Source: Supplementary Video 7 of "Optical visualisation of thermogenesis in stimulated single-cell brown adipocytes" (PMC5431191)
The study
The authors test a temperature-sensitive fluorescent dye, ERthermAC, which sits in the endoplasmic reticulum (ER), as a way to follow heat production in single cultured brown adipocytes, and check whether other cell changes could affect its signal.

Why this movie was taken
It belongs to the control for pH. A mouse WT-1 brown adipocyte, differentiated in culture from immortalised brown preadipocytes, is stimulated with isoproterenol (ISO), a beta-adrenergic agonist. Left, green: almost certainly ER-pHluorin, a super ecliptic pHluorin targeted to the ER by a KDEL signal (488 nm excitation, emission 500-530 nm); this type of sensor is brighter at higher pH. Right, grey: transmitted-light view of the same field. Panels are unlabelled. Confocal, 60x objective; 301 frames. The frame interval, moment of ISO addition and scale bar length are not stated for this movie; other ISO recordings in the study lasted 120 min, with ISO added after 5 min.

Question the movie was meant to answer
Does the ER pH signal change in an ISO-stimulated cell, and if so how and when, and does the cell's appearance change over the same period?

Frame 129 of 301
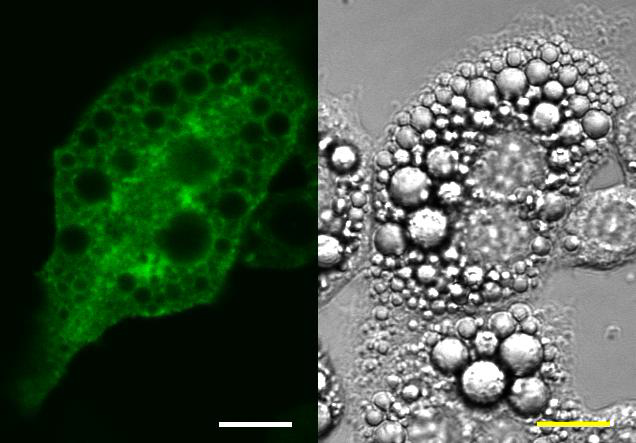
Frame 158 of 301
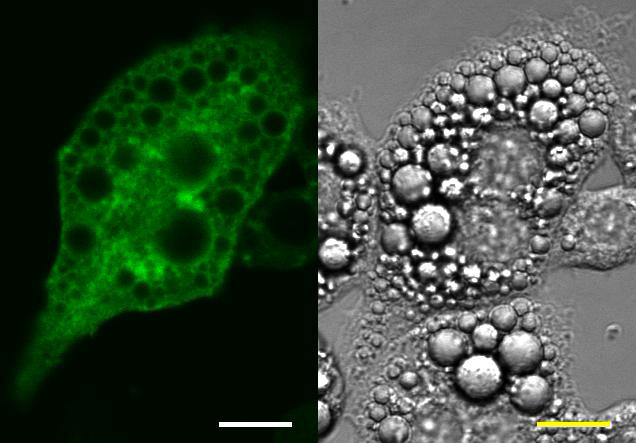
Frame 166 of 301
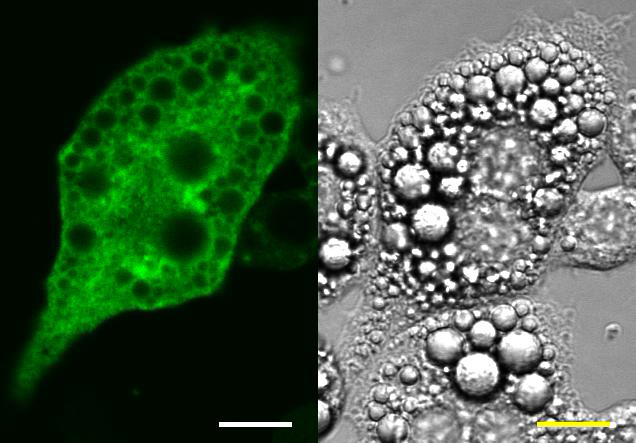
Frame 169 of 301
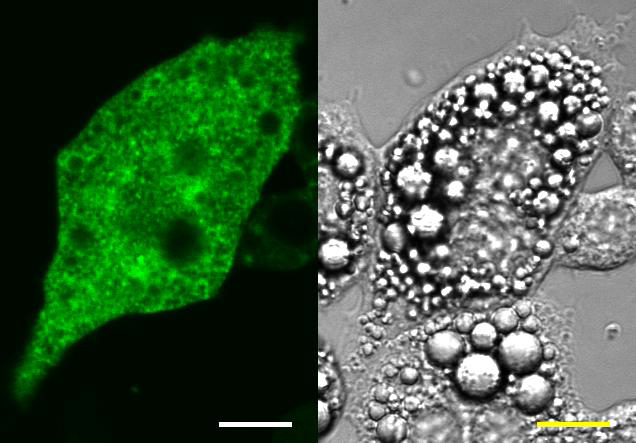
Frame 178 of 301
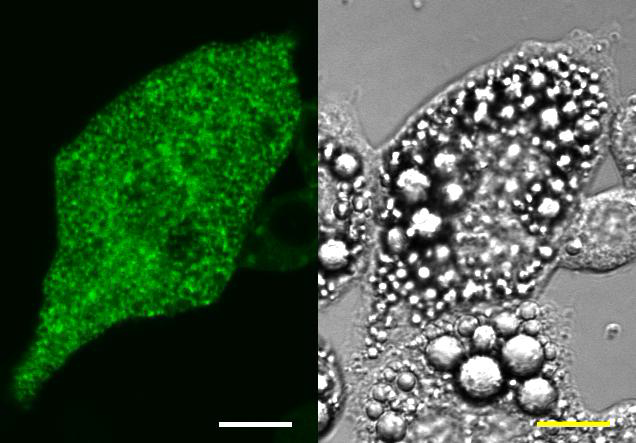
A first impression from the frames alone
Lasting droplet-contrast switch occurs in three touching or nearby cells, one after another. The left-hand neighbour's droplets become bright-cored and dark-rimmed around frames 121-138, the labelled adipocyte's around 163-172, and the adjoining cell's around 193-218. None visibly reverts. Each cell changes while the others hold their look, so a stage focus shift is unlikely. The delays are far longer than receptor signalling should need. Independent thresholds, set by fuel, UCP1 or receptor level, are the simplest reading. The order also runs through neighbouring cells at roughly similar intervals, so a relayed signal (mechanical pull, released fatty acid, ATP, heat or gap-junction signal) deserves a test, although three cells cannot establish propagation.

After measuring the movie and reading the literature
Brown fat cells switch on one by one
After the same drug, three neighbouring brown fat cells change their look at different times; the source paper already reports such staggered responses, and timing in larger fields gave no sign that one cell sets off the next.

What could not be tested comes first: no movie lacks the drug, and nothing here blocks contact or signals between cells, so the cause of each cell's delay is open.

The observation is real in 3 of 3 named cells. Their fat droplets turn bright-cored and dark-rimmed one cell at a time, at fitted frames 126, 167 and 201. The labelled cell flips in about 4 frames, the others over 23 and 39. While one changes the others hold, so focus or lamp cannot explain it. Matching the paper's pH plot gives about 20 s per frame, so roughly 37, 50 and 62 minutes after isoproterenol. Two results qualify it: the lower part of the labelled cell falls back to near its starting value by this measure, and the lower cell drifts before it switches.

In the labelled cell the change coincides with the ER pH jump. In Video 4, 2 of 2 cells darken when their mitochondria depolarise, at about 18 and 60-66 minutes. In Video 2 the central cell repeats the change; a second cell is unclear.

Does one cell set off the next? Wider fields were tested against shuffled times. In Video 1, 11 of 25 cells followed a neighbour by 2-15 minutes, with 10.0 expected (p=0.40). In Video 3 it was 6 of 23 with 7.6 expected (p=0.91). In Video 5, human cells, 5 of 10 with 4.2 expected (p=0.36). None of 3 fields shows significant clustering; Videos 1 and 5 lean weakly positive, Video 3 the other way. In Video 1's layout a planted full wave was nearly always found, a half-strength wave at most half the time. So a dominant relay is excluded in that field, and a weak influence is not. Patches were placed by hand, one field per movie.

The best reading is that each cell has its own delay (about 80%). A null spatial test does not prove it.

The source paper already has this. It states that cells respond after a lag at different times, ties this to a morphological change and the pH rise, and leaves the cause of the staggering open; Figures 2, 4, 5, S8, S10 and S16 show it. Only the neighbours' times and the null spatial test are added. ATP release by WT-1 cells (PMC13548067) keeps a weak paracrine effect possible. As a finding it is ordinary.

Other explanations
1. Relay between neighbours as the main cause (ATP, fatty acid, gap junction, heat, pull). For: three nearby cells, roughly similar gaps; WT-1 cells release ATP on ISO (PMC13548067). Against: no spatial order in 0 of 3 fields tested; a large SV1 cell switches at 64 min beside one that switched at 25 min. About 4%.
2. Weak neighbour influence on top of own delays. For: low power for weak effects; weak positive lean in SV1 and SV5; two adjoining human cells switch at 45.7 and 47.3 min. Against: nothing significant, and SV3 leans the other way. About 8%.
3. Local differences shared by neighbours, or uneven ISO arrival. Against: no clustering; FCCP acts at once in all cells according to the text. About 3%.
4. Focus shift, lamp change or splicing. Against: one cell at a time while others hold. Under 1%.
5. Phototoxicity or cell damage setting the times. For: no ISO-free transmitted-light movie. Against: vehicle traces stay flat for ERthermAC (Figs 2B, 5B, S7) and ER pH (S16B). About 4%.

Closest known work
Nearest: PMC5431191 (source, opened): the same staggered onset and accompanying morphological change. What is left as new is only a null spatial-order test and the two neighbours' times in this movie.
PMC5518710 (opened by passages): ISO-stimulated brown adipocytes, mitochondrial pH rise and depolarisation crossing single cells as a wave, then ERthermAC drop. Same sudden event; wave is within a cell, no cell-to-cell relay in the passages read.
PMC13548067 (opened by passages): ISO makes WT-1 cells release ATP through pannexin-1, with autocrine and potentially paracrine action; no map of switch times in the passages read.
PMC13204437 (opened by passages): gap-junction coupling affects norepinephrine Ca2+ responses in perivascular fat and cites Cx43 propagation in beiging white fat; other tissue and readout.
PMC5635136 (opened by passages): single-cell temperature in brown adipocytes; passages found did not treat staggering.

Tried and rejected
- Raw dark fraction without normalisation: distorted by lamp dips; replaced in a check.
- Corner cell as a fourth step: rejected as motion at the frame edge.
- Per-pixel switch maps: pixels within a cell are not independent; hand-placed cell patches used instead.
- SV1 first pass, 26 automatic calls: null; then 25 after dropping two suspect early calls and adding one gradual responder; still null, also for neighbour limits of 90, 110 and 140 pixels.
- SV3 mean red: unreliable from green bleed; replaced by red puncta contrast (24 cells: 36.1 v 28.0 min, p=0.98), then half-maximum timing without the weak 115 min call (23 cells); null both times.
- SV2 second cell and SV4 lower-right automatic half-rise times (24.7 and 0.0 min): wrong, the first from a gradual rise, the second from debris in frame 1; the SV4 time was read from the trace.
- Responder clustering in SV1: 0.54 matching pairs v 0.50 by chance, p=0.28.

